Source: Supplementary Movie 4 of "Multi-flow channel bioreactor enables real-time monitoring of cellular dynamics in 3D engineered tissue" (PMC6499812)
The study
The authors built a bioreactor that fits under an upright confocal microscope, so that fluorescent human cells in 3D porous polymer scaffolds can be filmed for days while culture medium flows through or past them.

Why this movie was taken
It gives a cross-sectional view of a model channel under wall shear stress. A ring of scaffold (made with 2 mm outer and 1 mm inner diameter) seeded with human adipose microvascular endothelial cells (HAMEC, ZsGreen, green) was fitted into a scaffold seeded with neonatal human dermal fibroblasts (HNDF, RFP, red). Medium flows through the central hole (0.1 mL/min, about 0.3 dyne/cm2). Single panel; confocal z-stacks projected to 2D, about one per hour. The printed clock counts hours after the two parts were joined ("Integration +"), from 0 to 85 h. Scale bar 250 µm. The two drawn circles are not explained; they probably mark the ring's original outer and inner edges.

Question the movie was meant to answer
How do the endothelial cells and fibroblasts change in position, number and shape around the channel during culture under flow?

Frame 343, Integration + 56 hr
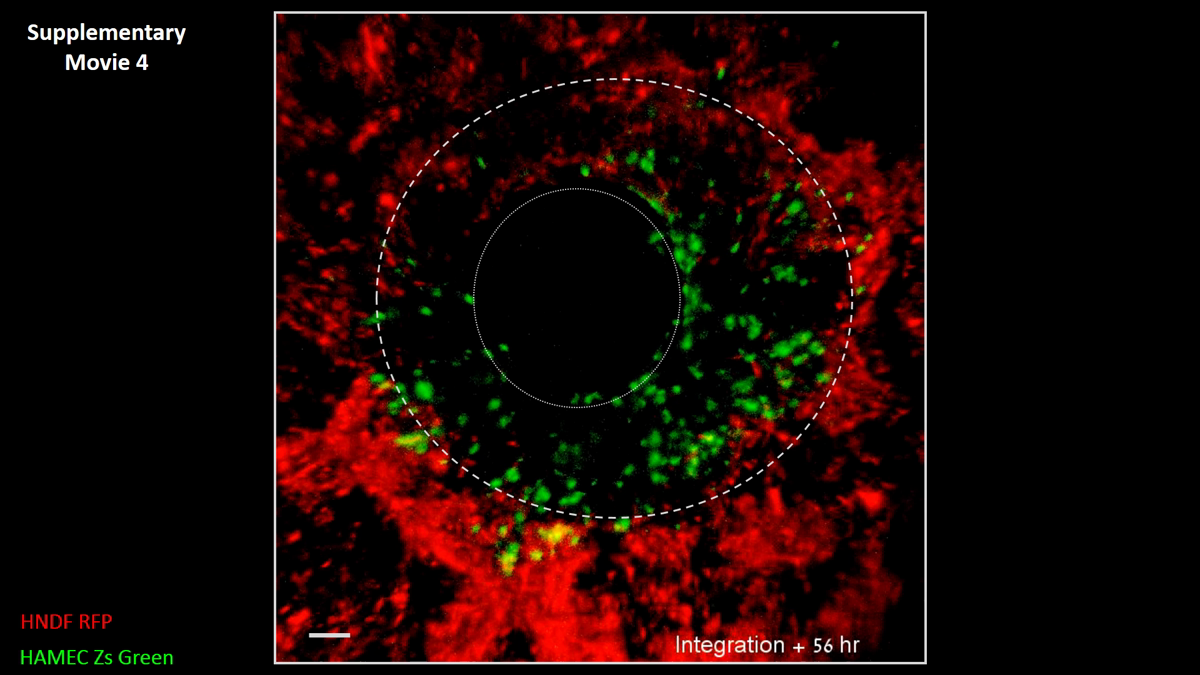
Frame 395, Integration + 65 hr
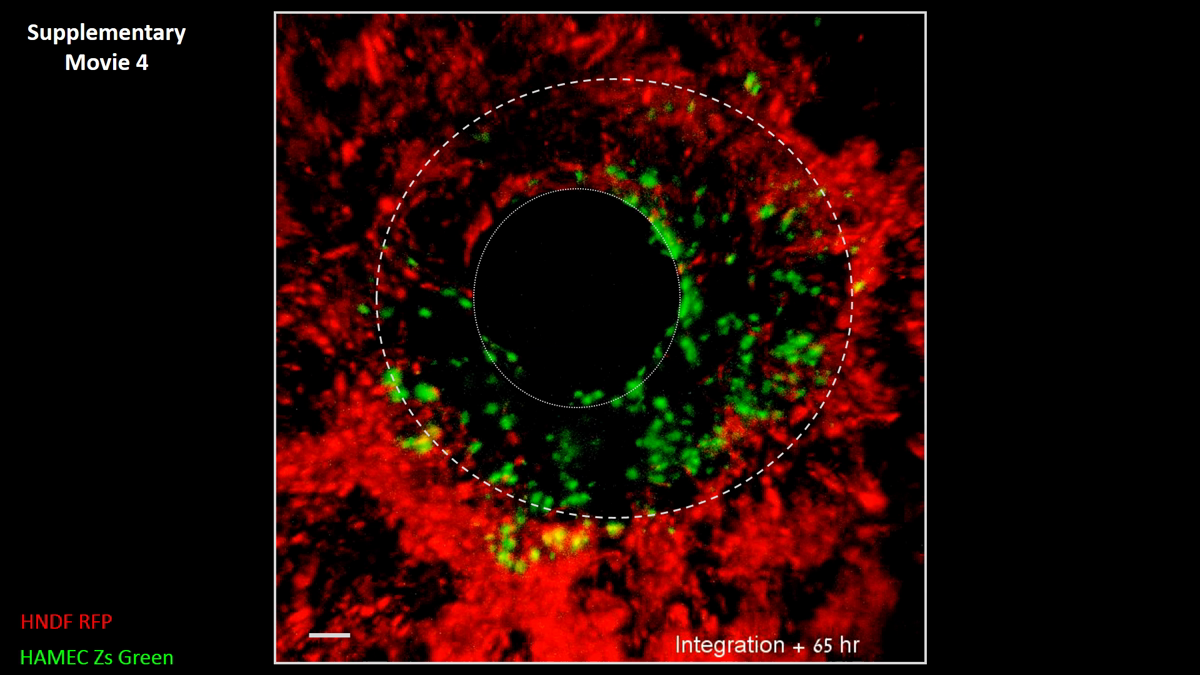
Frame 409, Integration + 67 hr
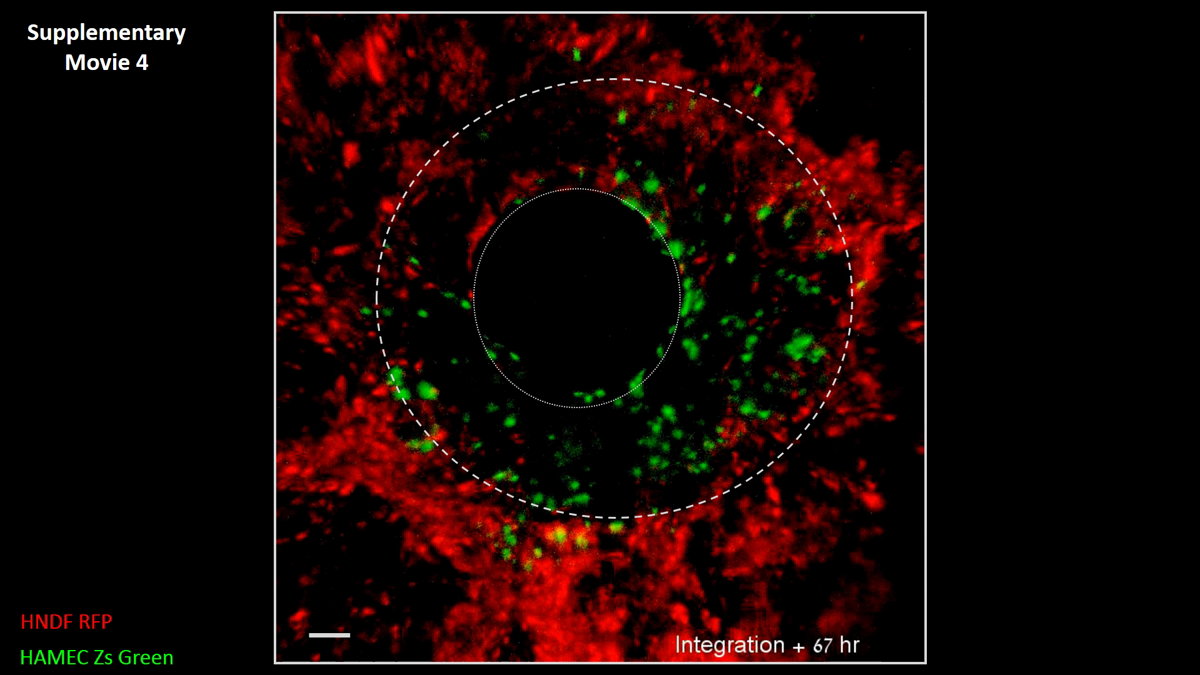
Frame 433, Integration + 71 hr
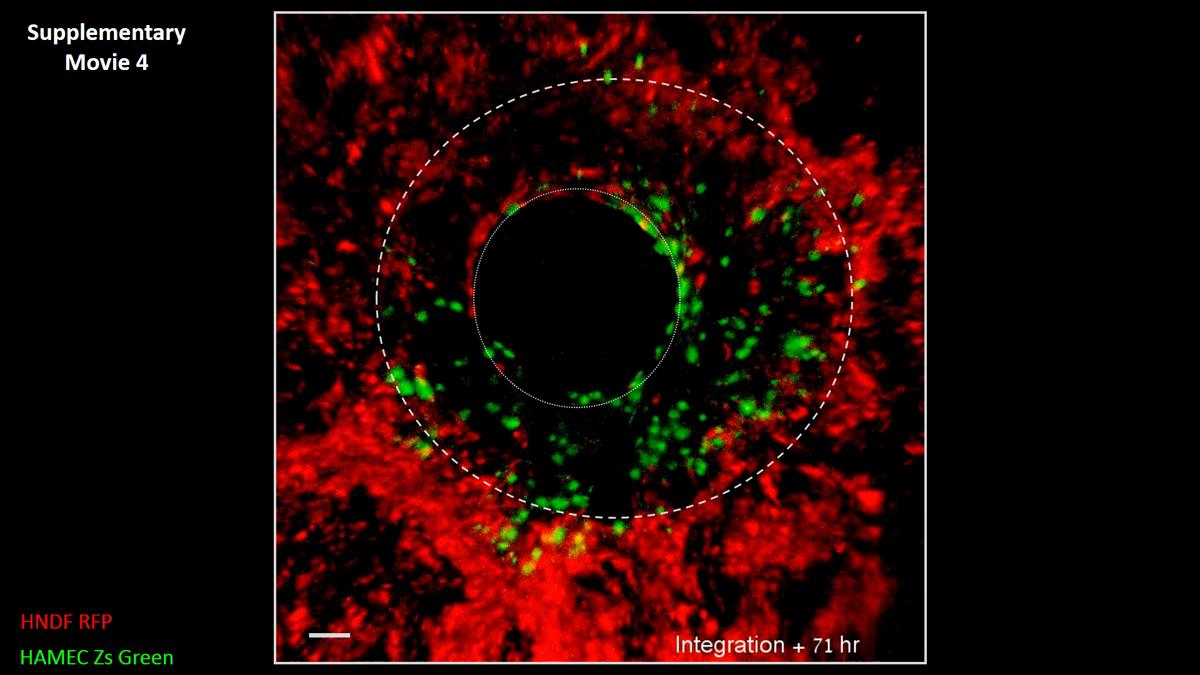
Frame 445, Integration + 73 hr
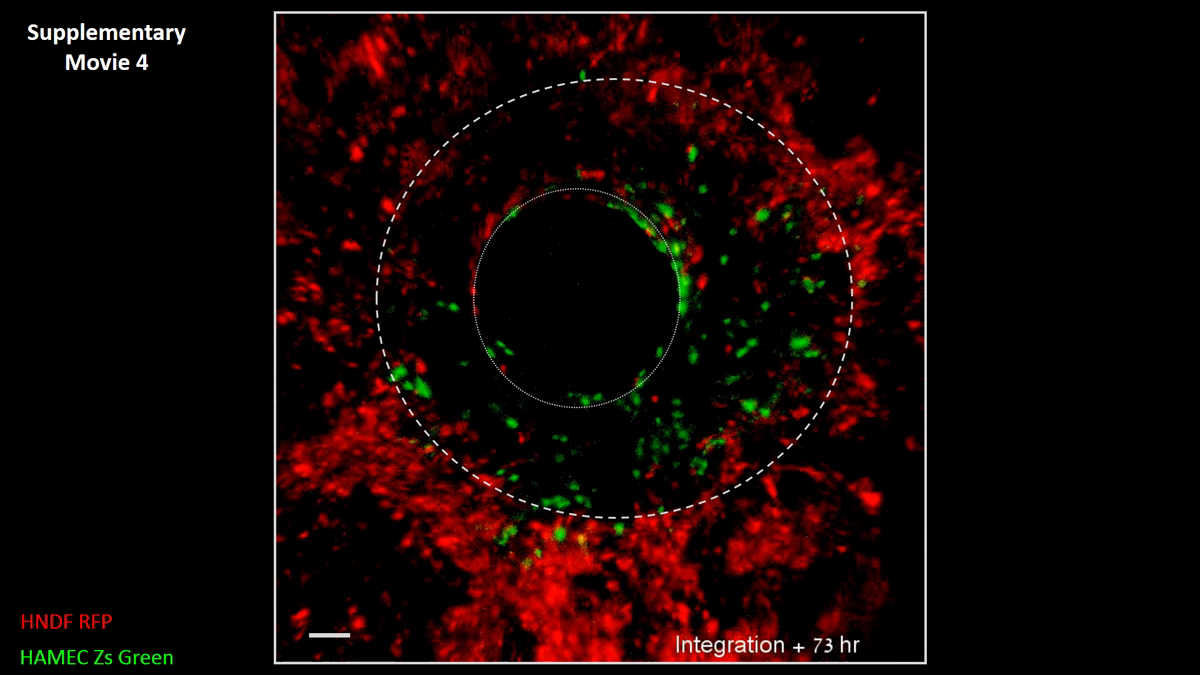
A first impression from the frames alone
HNDF accumulate at the lumen face while the middle of the wall stays sparse. Seen: HNDF become dense outside the seam and form a bright arc on the lumen face, with a dimmer, sparser zone between. A simple advancing front would be expected to leave most cells near the seam. Inference: HNDF may cross the wall and then stop or divide at the fluid interface, drawn by oxygen, nutrients, flow or the edge of the scaffold; or some HNDF reached the lumen by another route, such as being carried in medium or during assembly. Better optical detection at the open edge is an alternative.

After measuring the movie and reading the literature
Skin fibroblasts line a narrowing flow channel
In one filmed construct, fibroblasts that enter the ring wall form a bright band on the upper edge of the flow channel and move inward as it narrows; the authors already reported this new border, and the darker strip behind it covers about a third of the ring or less in the reported window and partly depends on display contrast.

What cannot be tested comes first. No cell was followed from seam to lumen, there is no sectioned sample and no ring without endothelial cells, and the one bypass control has dense fibroblasts beside the hole on one side. Cause and flow dependence are therefore open.

The observation holds where it was reported. In the upper and upper-left wall, fibroblast signal is high at the channel face, low in mid-wall and high at the seam within the same frame: 73, 10 and 36 at frame 423 in the upper left. It does not hold all round. By a zone-mean test, 8 of 23 angular bins at frame 423 and 6 of 24 at frame 465 show it, rising to 16 of 24 at frame 519. A looser peak test gave higher counts but shuffled profiles passed it as often or more, so it is discarded.

The band does not form by stopping at a fixed wall. It is first seen as scattered cells in mid-wall, becomes an arc at 55-58 h, moves inward, and passes the original circle at about 71-80 h. The upper-left tissue edge moves about 315 um in about 30 h. Texture near the upper rim moves inward at about 0.65 px per step in both colours, faster than the seam (red 0.30, green 0.06), but the lower-right rim barely moves.

In Movie 5 the flow construct shows the pattern in 3 to 6 bins of 21-24 and the control in 0 of 16-24. Edge movement is mixed: flow moved more at right and top, the control more at bottom and upper left. That is one construct per arm, so no flow effect is claimed.

The emptiness of mid-wall is partly display. The authors' higher-contrast panels show the upper mid-wall red on day 4, and their curve has fibroblast area in the ring rising from about 4% to about 90% by day 5.5. The strip is relative and transient, and scattering in thick projections may add to it.

The paper states that fibroblasts bridged the ring and created a smooth, rounded new inner border, shown in Fig 5d and Supp Fig 1. The nearest independent paper opened, PMC4799373, describes fibroblast tissue closing a round hole by contraction and edge-aligned migration; pore-filling studies describe an inward-moving concave edge. The ordinary reading, at about 65%, is a tissue closing a round hole. What remains is a transient profile detail in part of the ring.

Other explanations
1. Optics and display as the whole cause (better detection at an open edge, scattering, contrast stretch): about 20%; likely contributes to how empty mid-wall looks. For: source panels show upper mid-wall filled on day 4; stacks of 400-600 um were projected and contrast-equalised. Against: the lower channel edge is open and carries green with almost no red rim until about 80 h; the band starts mid-wall and travels; in the Movie 5 control an open edge next to dense HNDF is not brighter (right, frame 220: 130, 164, 175, 199, 204). No sectioned sample exists to settle it.
2. HNDF reached the lumen through medium or during assembly: about 8%. For: no continuous single-cell tracks; entry from outside the imaged depth cannot be excluded. Against: no red at the upper lumen face before mid-wall cells appear.
3. Patchy cell islands read as a rim and a gap: about 5% for the upper sectors, more for the rest of the ring. For: the peak test is matched by shuffled profiles. Against: continuous arc over neighbouring sectors that persists and moves.
4. Drift of the whole construct: about 2%. For: red outside the seam moves 0.31 px/step inward at the top. Against: green at the same seam moves 0.06, and motion differs by sector.
Mechanism, not separable here: attraction by oxygen, nutrients or shear versus edge geometry. Flow dependence rests on one construct per arm. For: control 0 of 16-24 bins; control right edge 118 to 114 px vs flow 115 to 94, top 110 to 102 vs 115 to 84. Against: control bottom edge moves more than flow (127 to 111 vs 95 to 91), control upper-left edge moves more (140 to 105 vs 106 to 93, in a dim, threshold-sensitive area), and the control left sector has a weak rim at frame 240 (23, 11, 14, 15, 19). So smaller shrinkage without flow is not shown.

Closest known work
PMC6499812 (opened; source): same construct, reports the HNDF inner border. Left over: the transient rim-and-gap profile in part of the ring, and its travel.
PMC4799373 (opened, passages read; nearest independent paper): a hole in a 3D fibroblast-collagen tissue rounds and closes by whole-tissue contraction, tangential migration at the edge, radial movement farther back, and fibronectin built inside the gap. Same: fibroblast tissue closing a round hole with cells aligned along its edge. Differs: NIH-3T3, static, wound, no endothelial ring, closes in about a day.
PMC3350529 (opened, passages read): tissue in 0.5 mm radius pores moves its concave edge inward, with actin rings. Same scale. Differs: osteoblast line, solid wall, static.
PMC3764044 (opened, passages read): primary human dermal fibroblasts fill scaffold pores layer by layer. Differs: much smaller pores, static.
PMC12630036, PMC4882012, PMC3016412: search abstracts only, not opened.
Left as new after these: only a relative, transient HNDF-poor strip behind the edge, in at most 9/23 bins of one construct in the reported window.

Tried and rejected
Checks: wrong ellipses, discarded, replaced after overlay check (13). A check: no output, replaced by 26. A check: automatic lumen masks leaked into dark wall in the Movie 5 control and early flow frames; replaced by edge-aligned profiles (35, 38, 39), which depend on a brightness threshold and, in Movie 5, on an assumed outer limit because no seam is drawn. A check peak test: rejected, because block-shuffled profiles pass as often or more (39). An earlier statement that the control did not shrink comparably is withdrawn, since two of its sectors moved more than flow (35). Single-cell tracking not done: crowded hourly projections. Searches (23-25, 30, 31, 36, 37) found no paper describing a fibroblast rim with sparse mid-wall under channel flow; openly licensed titles and abstracts only.

